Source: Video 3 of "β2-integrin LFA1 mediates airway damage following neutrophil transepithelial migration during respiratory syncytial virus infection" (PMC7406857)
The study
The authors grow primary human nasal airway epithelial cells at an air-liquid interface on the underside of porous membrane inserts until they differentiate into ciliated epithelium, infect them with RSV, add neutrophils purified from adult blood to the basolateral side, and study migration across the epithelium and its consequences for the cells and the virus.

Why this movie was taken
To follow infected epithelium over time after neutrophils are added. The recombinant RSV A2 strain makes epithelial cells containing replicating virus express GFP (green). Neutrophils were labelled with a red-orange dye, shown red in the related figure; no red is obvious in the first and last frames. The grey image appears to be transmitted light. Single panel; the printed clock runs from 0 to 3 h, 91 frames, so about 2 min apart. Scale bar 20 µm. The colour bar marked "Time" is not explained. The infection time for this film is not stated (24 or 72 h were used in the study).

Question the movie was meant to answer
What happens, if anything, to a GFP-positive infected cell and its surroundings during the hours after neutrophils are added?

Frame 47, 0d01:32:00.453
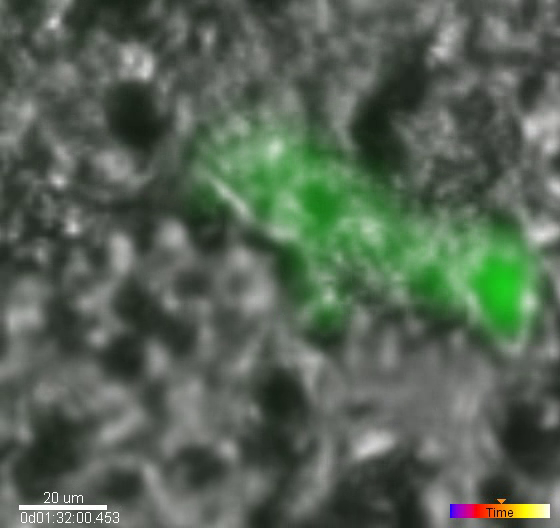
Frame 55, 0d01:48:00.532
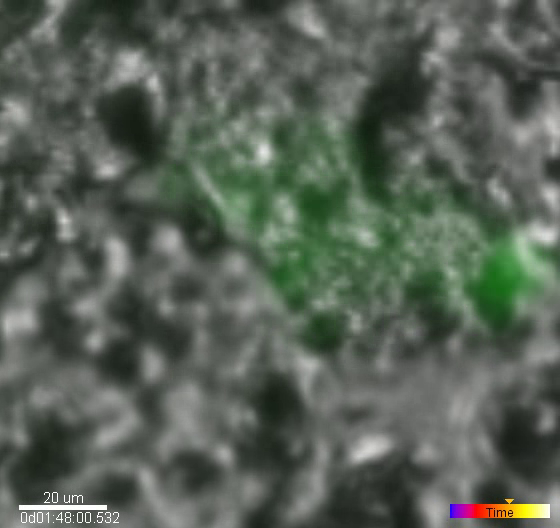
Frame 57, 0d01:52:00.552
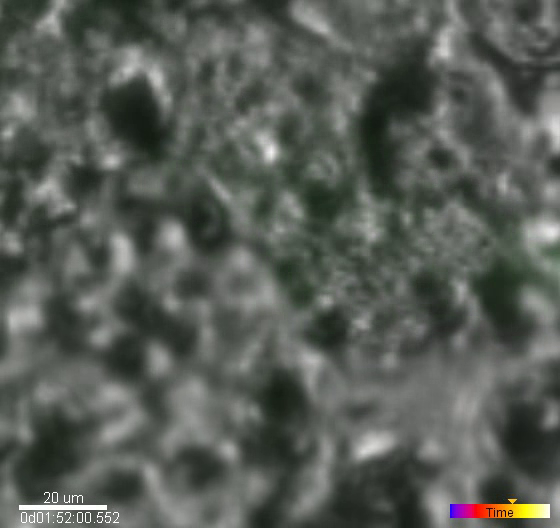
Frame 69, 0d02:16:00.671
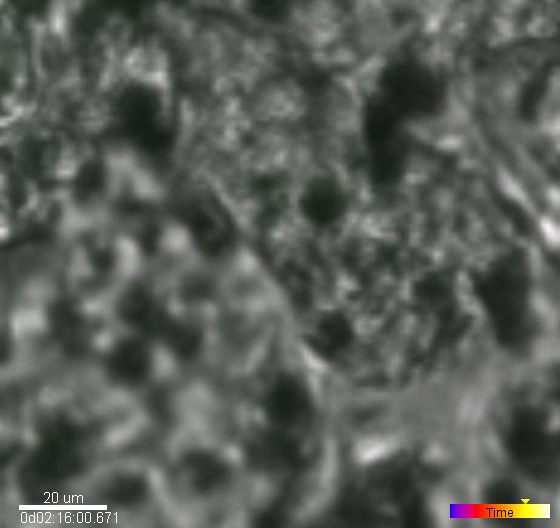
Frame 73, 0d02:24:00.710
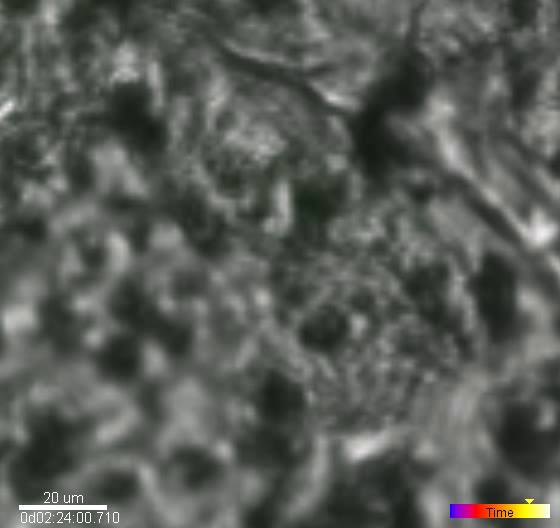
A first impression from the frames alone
The whole infected patch empties of GFP within minutes, with both of its regions falling at almost the same fractional rate. Seen: the patch keeps its GFP for about 1 h 44 min. Its total then falls by over 40% by 1 h 48 min and to about a tenth by 1 h 52 min. The compact body lags slightly, then matches the sheet. Granular texture and dark outlines stay in place, and the faint haze elsewhere barely changes. Known: a stable soluble protein does not vanish this fast when transcription stops, but it can escape a permeabilised cell. Inference: this is lytic death of a syncytium draining through one breach, or of neighbours rupturing together. The slight head start of the sheet suggests a breach there, nearer the retracting margin. Unit-like loss from an RSV patch could release its contents in one pulse.

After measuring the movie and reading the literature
Infected airway patch loses its glow within minutes
In one film, one RSV-infected patch of airway lining about 80 micrometres long kept its green virus reporter for an hour and three quarters, then lost about 98% of it along its whole length in roughly ten minutes, as would be expected if its outer membrane became leaky, although leakage itself was not tested.

Untested first: no permeability dye, membrane marker, focal stack or neutrophil-free film is available, so leakage, shared cytoplasm and neutrophil cause cannot be shown. The result rests on 1 of 1 patch; the other two movies have no green channel.

The infected patch really does empty abruptly. It is about 83 um long and 1940 um2. Its green signal is level from frame 45 to 53, then the registered fraction left falls to 0.86, 0.49, 0.19, 0.07 and 0.02 at successive 2-min frames. Once under way it loses 60-66% per interval, a half-time near 1.4 min. Outlines and granular texture broadly remain, sharpness does not change, and far haze barely moves. A stable reporter cannot fade this fast by loss of synthesis (established knowledge), so escape through a permeable membrane is the best reading, about 75%.

Some measurements weaken it. Texture correlation in the patch dips more than in the surroundings at frames 55-56. The compact body shifts up and right as it dims, and weak green persists at the frame edge until frame 60, so some material moved rather than drained. The near halo at frames 54-55 is patchy and within 15 um, so swelling could explain it. Shedding or focal escape keeps about 12%.

The first reader's equal fractional fall mostly holds: ten 8-um bins have 7-8% spread at frames 55 and 56, rising to 15% at frame 57; the outermost body bin was excluded because it moved. That evenness argues against the proposed single marginal breach. In a simple diffusion model, a sole end leak leaves a lowest-to-highest ratio of 0.09-0.14 at 5-25 um2/s and 0.45 at 40, and a leak one fifth along, near the early dip at -27 um, gives at most 0.51; the measured ratios are 0.72 and 0.65. A broad or central leak fits better. Neighbouring cells rupturing within about a minute fit too, so a syncytium is possible but not shown.

Fig 5h gives one coarse parallel: a green cluster present at 40 min, gone at 50, with a nearby green cell persisting. It is not the deposited Video 3, where loss comes at about 1:46-1:54 and no red is found.

The source reports the disappearance and a bulk LDH rise. The nearest other paper, PMC11334017, describes a green infected cell vanishing; rupture of SARS-CoV-2 spike syncytia and sudden protein permeability in pyroptosis are known. What remains is the minute-scale, patch-wide time course: a new case of a known kind, n = 1.

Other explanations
Within the lysis reading, by geometry:
1. Neighbouring infected cells rupturing separately but nearly together: about 40%. For: 1943 um2 seems large for one ciliated cell (general knowledge); GFP clusters at 72 h. Against: half-loss within about 70 s (interpolated).
2. One syncytium or flat cell with distributed or central leak: about 50%. For: uniform fractional loss. Against: no evidence of shared cytoplasm.
3. One breach at the retracting margin (first reader): about 10%. Against: no gradient. For: small early dip in the sheet.
Instead of lysis:
4. Patch shed or left focus: about 12%. For: sloughing reported in the paper, culture hangs downward, green moves out at the right edge, texture correlation dips. Against: sheet fades in place, outlines stay, sharpness unchanged. One focal plane, so not excluded.
5. Excitation, exposure or display failure: about 3%. Against: haze nearly flat, edge green persists to frame 60. Haze may be partly display offset, so an imperfect control.
6. Bleaching, transcription stop, proteolysis or pH quenching: about 5%. Against: 1 h 44 min plateau, then half-time near 1.4 min.
The remaining about 5% is unassigned.
Trigger: cannot tell. No red label detectable (red-blue excess flat, 3.6-5.7). A dark crescent-bearing round object beside the sheet predates the loss and does not visibly change at it.

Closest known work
Nearest: PMC11334017 (opened, passages). Same group and kind of model; its Supplementary Video 1 shows a GFP-expressing RSV-infected cell that 'disappears from the image' during neutrophil migration. Same event type. What is left as new: the minute-scale time course and the near-uniform loss along one 83 um patch, n = 1.
- PMC7406857 (source, opened): reports GFP loss in this film and a bulk LDH rise, not kinetics or spatial pattern.
- PMC7307165 (opened, passages): whole-well GFP lower 1 h after apical neutrophils; population level.
- PMC5928117 (opened, passages): A549 version; no single-cell GFP timing in passages read.
- PMC8384103 (opened): SARS-CoV-2 spike syncytia finally rupture with LDH release (GSDME pyroptosis); different virus, cell lines, no neutrophils.
- PMC6294780 (opened, passages): pyroptotic macrophages become permeable to intracellular proteins at sudden membrane rupture; different cell.
- PMC7552060 and PMC10611922 (abstracts only, not opened): lytic death of RSV-infected macrophages; soluble protein leaves pyroptotic corpses while organelles stay.

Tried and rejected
- Focus loss, drift, splicing: not supported by registration and sharpness; patch texture correlation does dip at frames 55-56.
- Excitation failure: unlikely; haze nearly flat, edge green persists.
- Travelling front: none resolved at 2-min sampling; one early bin at -27 um.
- Marginal breach from the sheet-first order: disfavoured; body motion confounds the order, and sole leaks at the end or at one fifth predict steeper gradients.
- Released-GFP plume: small near halo, patchy, within 15 um, not diagnostic.
- Labelled neutrophil at the event: no red found.
- Green reappearing elsewhere: in the sampled late frames no spot above 13.5 smoothed units.
- Replication in Videos 1 and 2: no GFP channel, 0 of 2 informative.

